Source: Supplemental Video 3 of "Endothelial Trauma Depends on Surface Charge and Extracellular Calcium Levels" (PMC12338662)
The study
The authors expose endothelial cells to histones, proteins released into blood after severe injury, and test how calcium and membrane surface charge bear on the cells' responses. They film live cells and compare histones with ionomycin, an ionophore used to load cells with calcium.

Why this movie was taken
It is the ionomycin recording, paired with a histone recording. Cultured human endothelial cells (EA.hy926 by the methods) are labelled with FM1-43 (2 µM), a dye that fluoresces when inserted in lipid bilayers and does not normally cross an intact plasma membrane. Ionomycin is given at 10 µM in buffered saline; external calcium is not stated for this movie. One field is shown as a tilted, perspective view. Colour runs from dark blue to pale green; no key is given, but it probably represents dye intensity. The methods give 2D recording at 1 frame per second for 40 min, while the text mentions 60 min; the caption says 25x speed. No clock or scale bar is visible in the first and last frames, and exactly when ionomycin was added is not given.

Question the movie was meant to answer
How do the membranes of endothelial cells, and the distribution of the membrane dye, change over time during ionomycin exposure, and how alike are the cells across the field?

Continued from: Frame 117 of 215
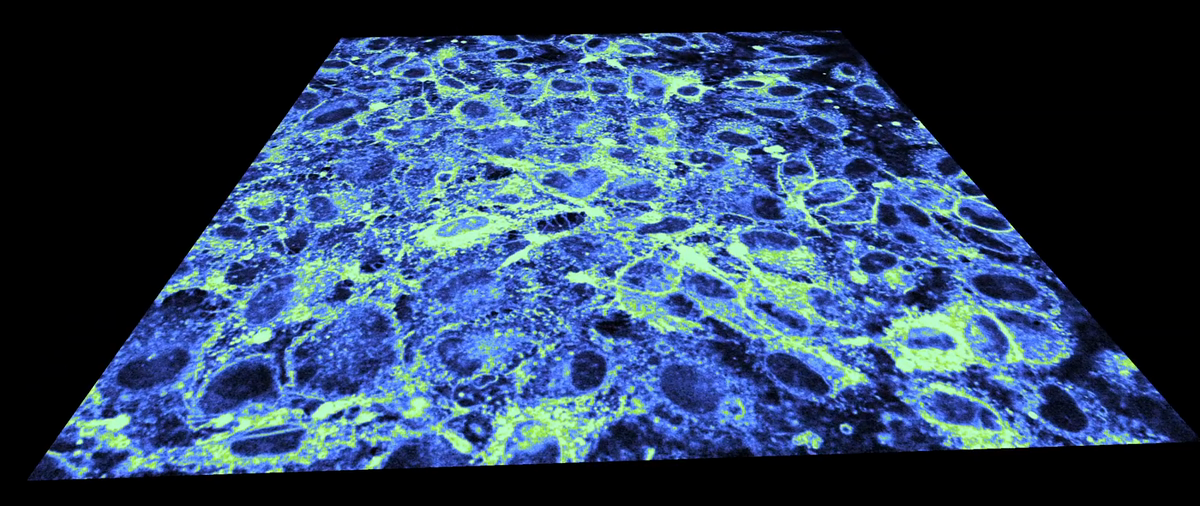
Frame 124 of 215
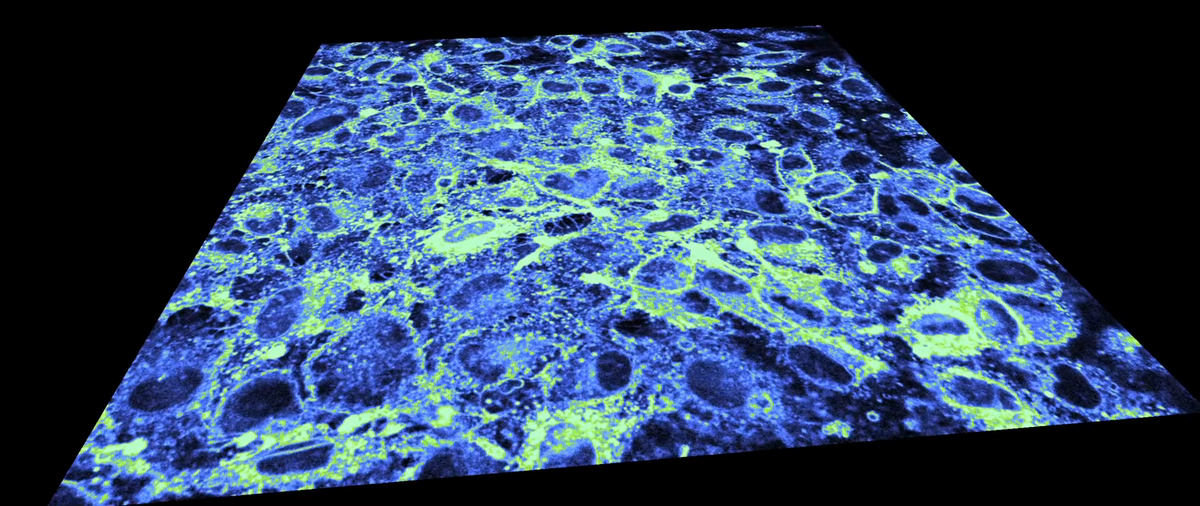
The bright pair of endothelial cells starts to change shape while the rest of the sheet gains FM1-43 only slowly. The labelled band across the brightest cell's nucleus fades by about a tenth, and the nucleus becomes a fuller, smoother oval within intense cytoplasm. Membrane lying over it may be retracting or unfolding, or the nucleus may be moving within the imaged plane. Because neighbouring cytoplasm keeps its label, bleaching is not the explanation.

The sparsely labelled cell nearby now has a sharply rimmed, indented nucleus that remains almost free of dye. FM1-43 in its cytoplasm has increased, so low starting label did not mean that the cell was inert. Local dye supply is still unlikely to explain the contrast between these neighbours; differences in membrane folding, endocytosis or leakiness are better candidates. Contacts beside the cleft hold.

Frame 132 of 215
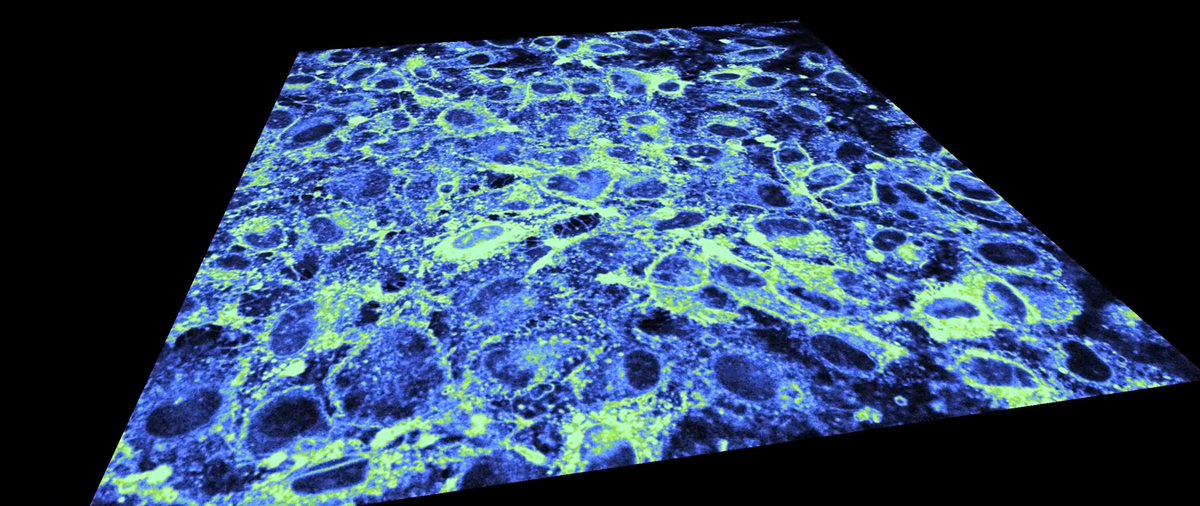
The brightest endothelial cell is remodelling its upper margin. Where short finger-like projections stood, small round dark-centred spaces with labelled rims begin to appear, as expected for early blebs seen in section: domes of membrane filled with dye-free cytoplasm. Another dark space starts to form below its partner. The band across the brightest cell's nucleus keeps fading and the nuclear outline becomes a clean oval, so the same cell changes at its surface and around its nucleus.

Elsewhere the sheet is steadier and average FM1-43 rises only about 1%. The scalloped edge of the neighbouring puncta-rich lobe stays in place, and the strands crossing the small dark gap in mid-sheet remain intact. One half of the heart-shaped dark area near that gap has become clearly labelled while the other stays darker; two nuclei may lie side by side or overlap there. Blebbing is a known response to high calcium in many cells, but the focus could also be moving through pre-existing structures.

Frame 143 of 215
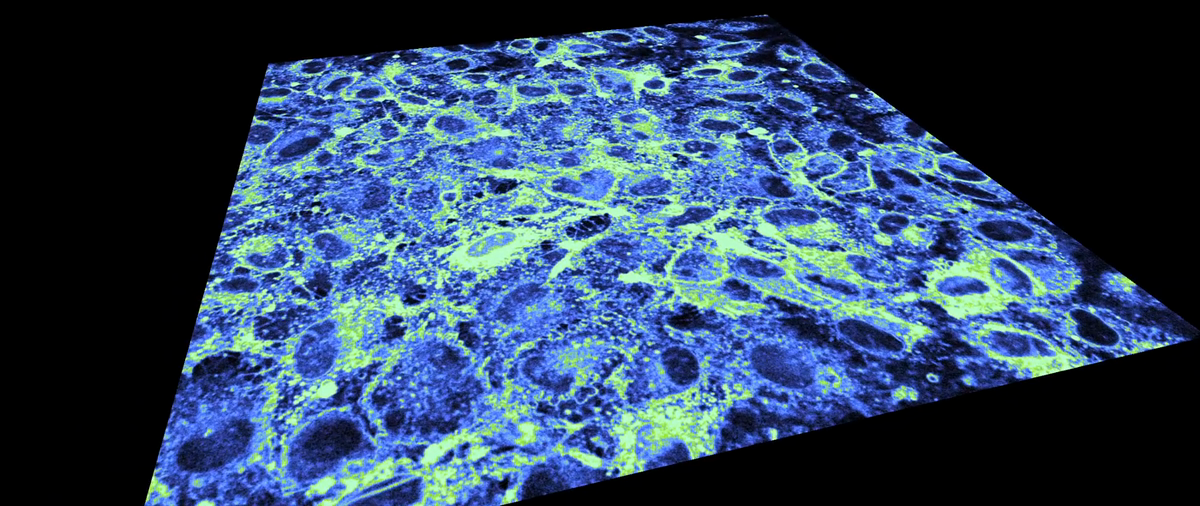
The endothelial cells resume a clear rise in FM1-43, to about 45% above the start, and blebs along the brightest cell become distinct. Several round, dark-centred spaces with labelled rims now line its upper margin, and one below its partner is plainly visible. Over both nuclei of the pair the overlying label drops further, and each becomes a cleaner oval. Because surrounding cytoplasm stays intense, the cells appear to be rearranging membrane rather than losing dye.

Near the closest corner the cleft narrows slightly and its interior is no longer empty, perhaps because membrane from the adjoining cells bulges or spreads into it. Behind it, the puncta-rich area beside the hazier nucleus grows denser. That nucleus still holds a curved labelled line, fitting an infolded envelope or overlying membrane. The nuclear envelope and cytoplasmic puncta are the places where incoming dye should show first, and both do gain.

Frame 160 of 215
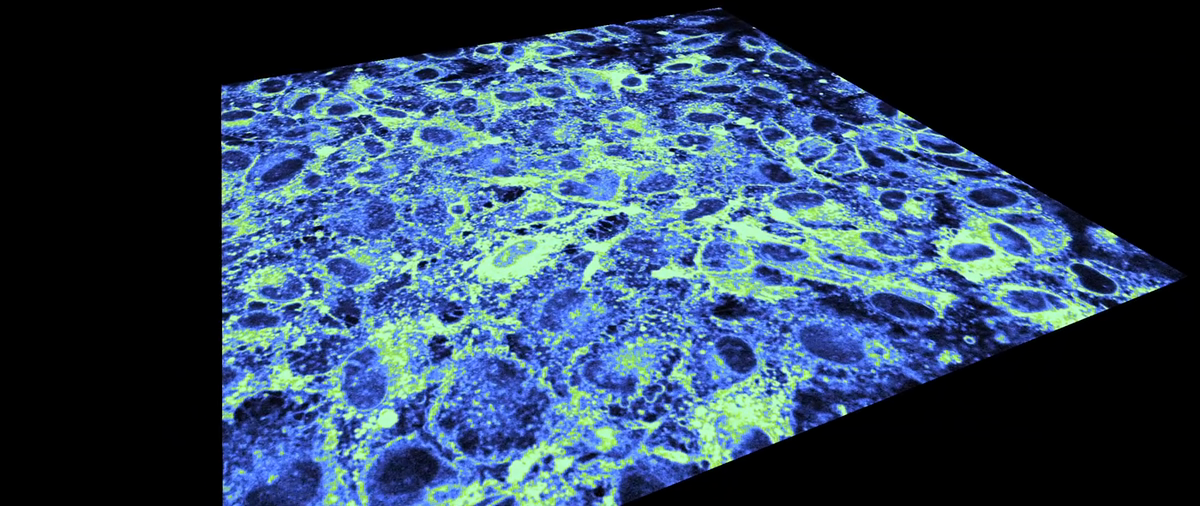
The bright pair's membrane remodelling continues: the band over the brightest cell's nucleus has almost gone, its partner's nucleus has cleared further, and the rimmed spaces along the margin are larger and more numerous. Meanwhile FM1-43 across the sheet rises to about half above its starting level. Blebs enlarging while dye accumulates suggests a surface that is both detaching locally from its cortex and turning over membrane.

Beside the hazier nucleus the dense field of labelled membrane keeps filling, and the cleft beyond narrows and fills with label. Another cell carries a compact labelled cap on one side of its nucleus. This cap has developed from a faint mottled patch and probably marks recycling endosomes or nearby Golgi membranes around the centrosome, although a surface fold could look similar. Its growth fits dye delivered inward by endocytosis. In the small dark gap of mid-sheet the strands are thicker and the dark space smaller, so neighbours are closing it and not pulling apart.

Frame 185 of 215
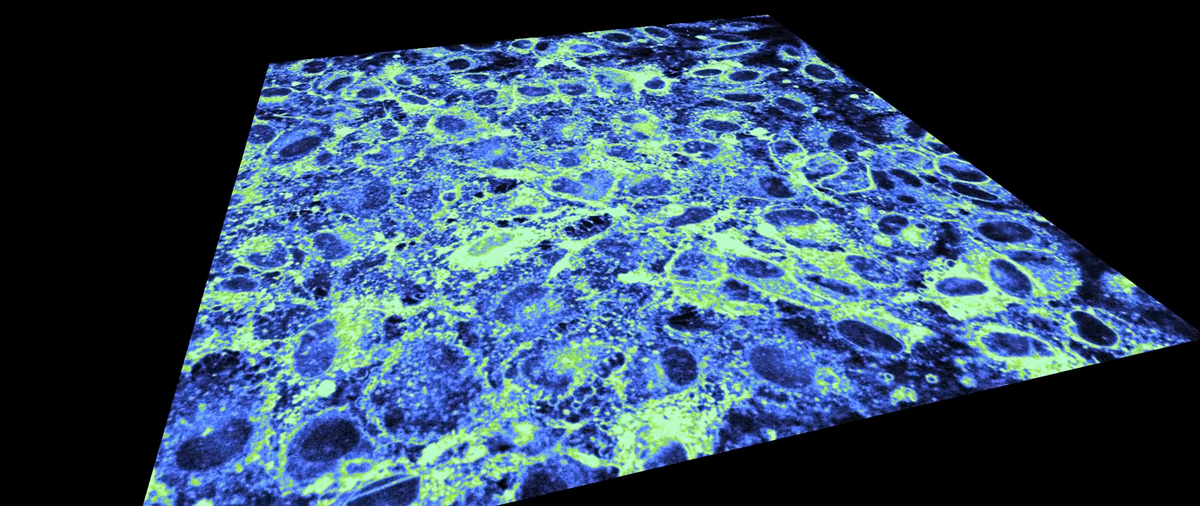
Endothelial cells across the sheet continue to gain FM1-43, reaching about 56% above the start, and blebs grow. The rimmed dark spaces on the brightest cell's margin are now round and well separated, and the pair of spaces between its partner and the sparsely labelled cell has enlarged. Near the front edge, a ring appears where only a faint spot had been and becomes a double ring, while a neighbouring older ring keeps its size. The new ones behave like growing blebs or vesicles, and the old one like a stable vesicle or attached particle.

The wall of the large cell beside the cleft is breaking into beads, so a smooth margin is becoming ruffled or vesiculated. The sparsely labelled cell keeps a very dark nucleus inside a thicker labelled rim. A companion close-up of this same field is described as a 30-minute recording after ionomycin and ends on the same cell states, so this movie probably spans about 30 min, near 8 s per frame.

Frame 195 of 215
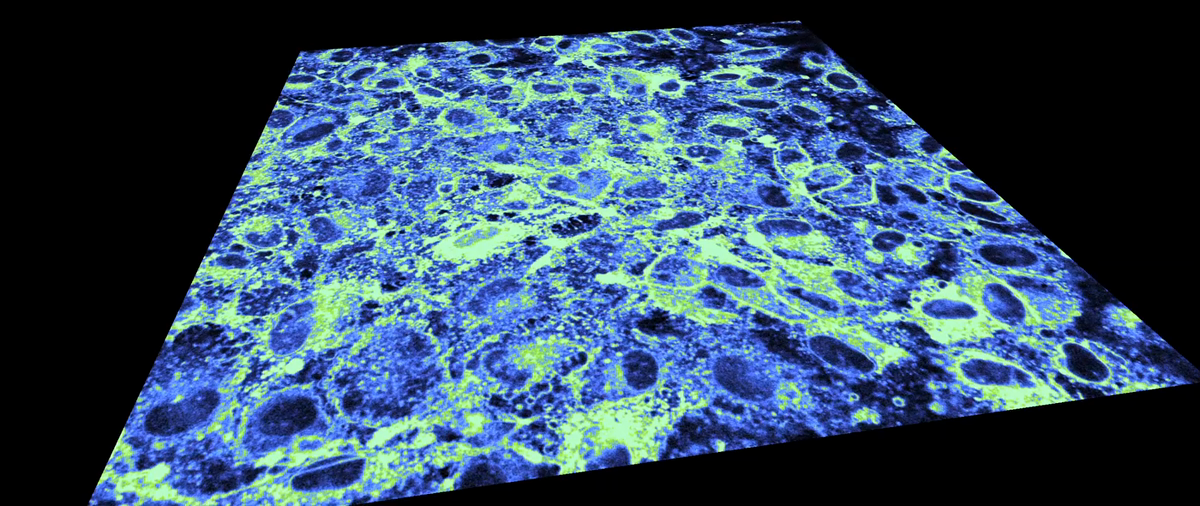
The endothelial cells hold the state they have built up, with average FM1-43 level over these frames and blebs still enlarging slowly. The round, rimmed dark spaces along the brightest cell's margin bulge toward the unlabelled space beyond it and did not exist at the start, so they are more likely blebs or outward-budding vesicles than vacuoles or gaps between neighbours. Tiny ones also sit on the strongly labelled process beside it. The larger space below its partner has a bright, nearly complete rim.

The cell below the pair now has a sharper, darker nucleus within intense cytoplasm, and the sparsely labelled neighbour's nucleus stays dark inside its labelled rim. The cleft near the closest corner is hard to follow as a clear channel, because its walls are beaded and its interior labelled. These local shape changes proceed without the cells detaching or the sheet opening.

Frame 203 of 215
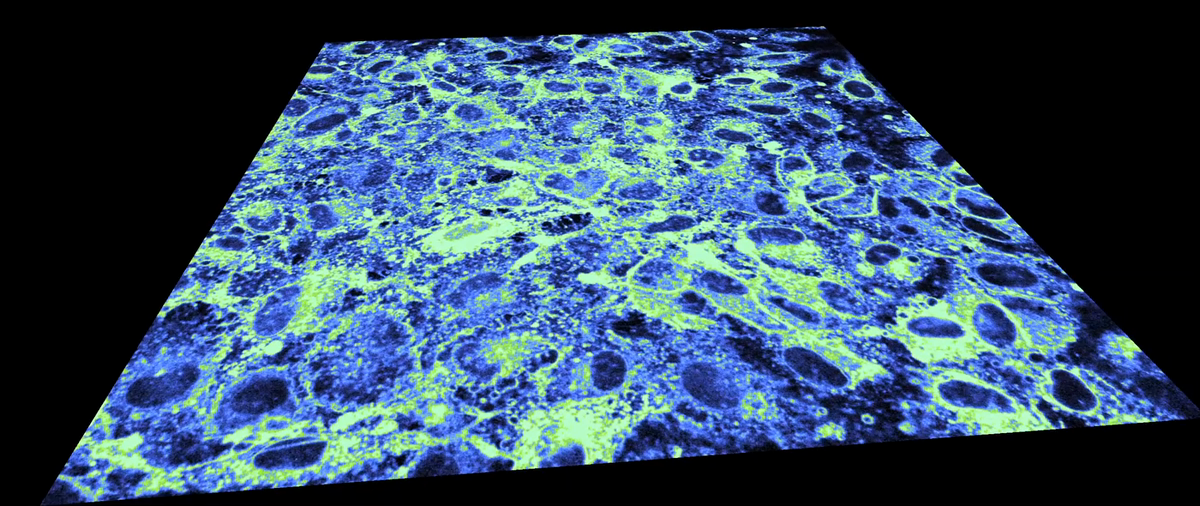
The blebs on the bright pair go on swelling while average FM1-43 rises only about 1%. The rimmed space between the pair and the indented nucleus is now roughly a fifth as wide as that nucleus is long, and its rim is brighter. Label around the indented nucleus has thickened into a strong ring, yet the nucleus itself stays nearly free of dye. The cell is gaining membrane-bound dye outside the nucleus without general flooding.

The bright pair's anatomy deserves care. A strongly labelled curved seam runs between the partner's nucleus and the puncta-rich lobe, and a dim, elongated oval lies just above that lobe. The seam could be a membrane fold, but it could also be the border with a third, overlapping cell whose nucleus is the oval. The lobe may therefore not belong to the partner, and it is filling with puncta of its own. Overlap would also help explain the strong starting label here.

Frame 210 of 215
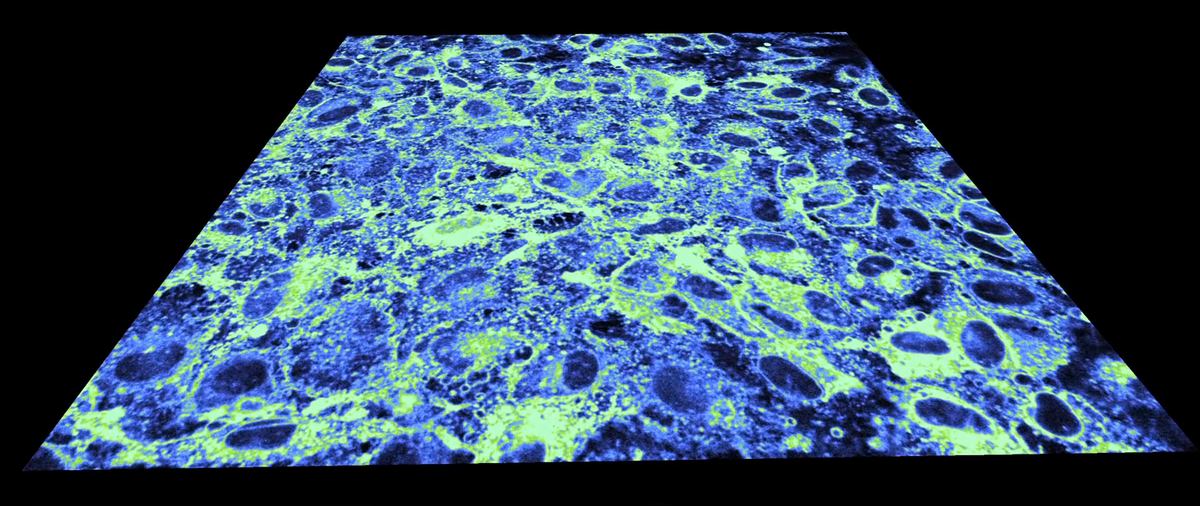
The endothelial cells keep their overall layout while FM1-43 rises a little more, by about 2%, and the blebs stay and slowly expand. The row along the brightest cell's margin is complete and round, and the two dark spaces beneath its partner have enlarged slightly without opening to the outside or fusing. Their persistence over many frames fits blebs that are growing or have stalled, unlike the minute-scale extension and retraction of ordinary cortical blebs in other cells. A weakened link between membrane and actin cortex would explain it, but actin is not labelled.

The curved seam and the lobe's scalloped margin persist, and the thin line over the nucleus near the closest corner is still there, so folds near nuclei do not all disappear as the brightest cell's band did. Nuclei remain darker than cytoplasm in most cells. The apparent turn of the sheet is the changing view.

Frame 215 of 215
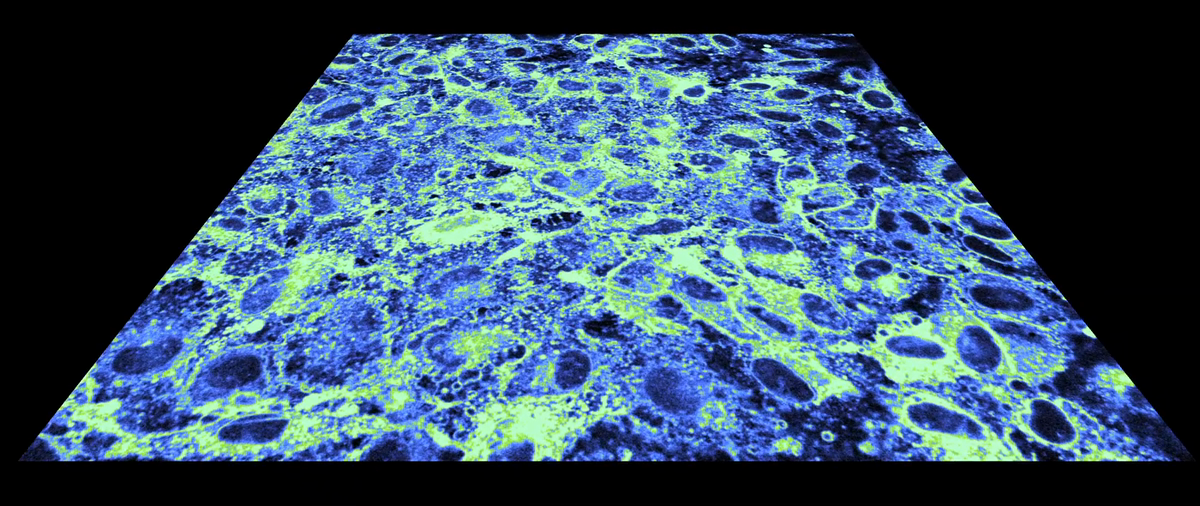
The endothelial sheet ends heavily loaded with FM1-43 and carrying blebs, with almost no further change in these last frames. The view has returned to its starting angle, so the end can be compared directly with the beginning: average label is about 60% higher, weakly labelled cell bodies have gained about three-quarters, and borders stand out less, partly because they were already near the display limit.

The change runs in one direction over nearly the whole sheet, but its form differs. Most cells fill with perinuclear puncta; the mid-sheet cell also labels strongly over its nucleus; the bright pair adds rounded blebs and loses the membrane band over one nucleus; large cells near the closest corner bead along their margins. Cells neither detach nor contract apart. Endocytosis of labelled membrane with calcium-linked blebbing would fit best, but slow leakage or a change in dye binding could contribute, and without an untreated, dye-only recording ionomycin's share is unproven.

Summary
Over the movie, endothelial cells exposed to ionomycin load steadily with FM1-43 and some then bleb. Viewed from matched angles, average label is about 40% above the start at frame 111 and about 60% above it at frame 215, on a display scale that saturates in the brightest areas. Almost every part of the sheet brightens.

FM1-43 inserts into the outer plasma membrane and usually reaches internal membranes by endocytosis or through a leaky surface. At frame 1 it marks mainly cell borders, folds and a few bright cells. The gain is visible from the first frames, is fastest up to about frame 100, nearly levels off until about frame 130, and then resumes more slowly. Puncta collect around nuclei, probably in endosomes and perhaps endoplasmic reticulum. Most nuclei stay darker than cytoplasm.

From about frame 130, round, dark-centred, rimmed spaces appear and grow on the margins of the bright pair, most likely blebs. Large cells near the closest corner later bead along their edges, and small gaps narrow. The cells do not detach or contract apart.

A companion close-up of this same field is captioned as 30 minutes and runs between the same start and end states, so the movie probably spans about 30 min, near 8 s per frame.

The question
The movie answers this for the dye. Labelling changes from border-dominated to punctate and perinuclear, and weakly labelled cell bodies gain about 75%. Cells share this direction but differ in extent and form. A mid-sheet cell and a front-edge cell gain most intensely, the far corner stays dim in absolute terms, and conspicuous blebs are seen in only a few cells.

Ionomycin's share is not settled. Companion recordings are described as made after ionomycin, but there is no untreated, dye-only movie. In the paired histone recording, average label stays flat for about the first third and then rises mainly in a subset of cells, so dye loading alone need not brighten a whole sheet; its settings and field differ. In Jurkat T cells, ionomycin doubles surface membrane and raises reversible FM-dye binding within 20 s, whereas cells lacking the scramblase TMEM16F internalise membrane and dye instead (PMC6345885). The slow internal gain here looks more like internalisation than rapid surface expansion, but scrambling is not excluded. Calcium and surface charge are not measured.

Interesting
1. The bright pair's round spaces replace short finger-like projections and keep growing; one between the pair and its sparsely labelled neighbour about doubles in width, to a quarter of that neighbour's nuclear length. Their place on the outer margin favours blebs over vacuoles. Confidence is moderate. Z-stacks with a cytosolic marker and an actin reporter would test this.

2. Compact labelled patches grow beside nuclei in several cells, from faint mottling at frame 1. They could be recycling endosomes near the centrosome. Confidence is high for the growth, low for the identity. Rab11 and centrosome markers, dynamin inhibition and an FM1-43-only control would test it.

3. The band across the brightest cell's nucleus fades between about frames 115 and 160, while the line over the nearest-corner nucleus and the oblique line below the pair persist to the end. A local fold may have flattened, or that cell may have moved relative to the imaged plane. Confidence is high for the fading, low for the cause. Lamin imaging in z-stacks would distinguish these.

4. Label over the mid-sheet cell's nucleus more than doubles, unlike most other nuclei. That cell may be leaky, or covered by labelled membrane. Confidence is low; a membrane-impermeant nuclear dye would decide.

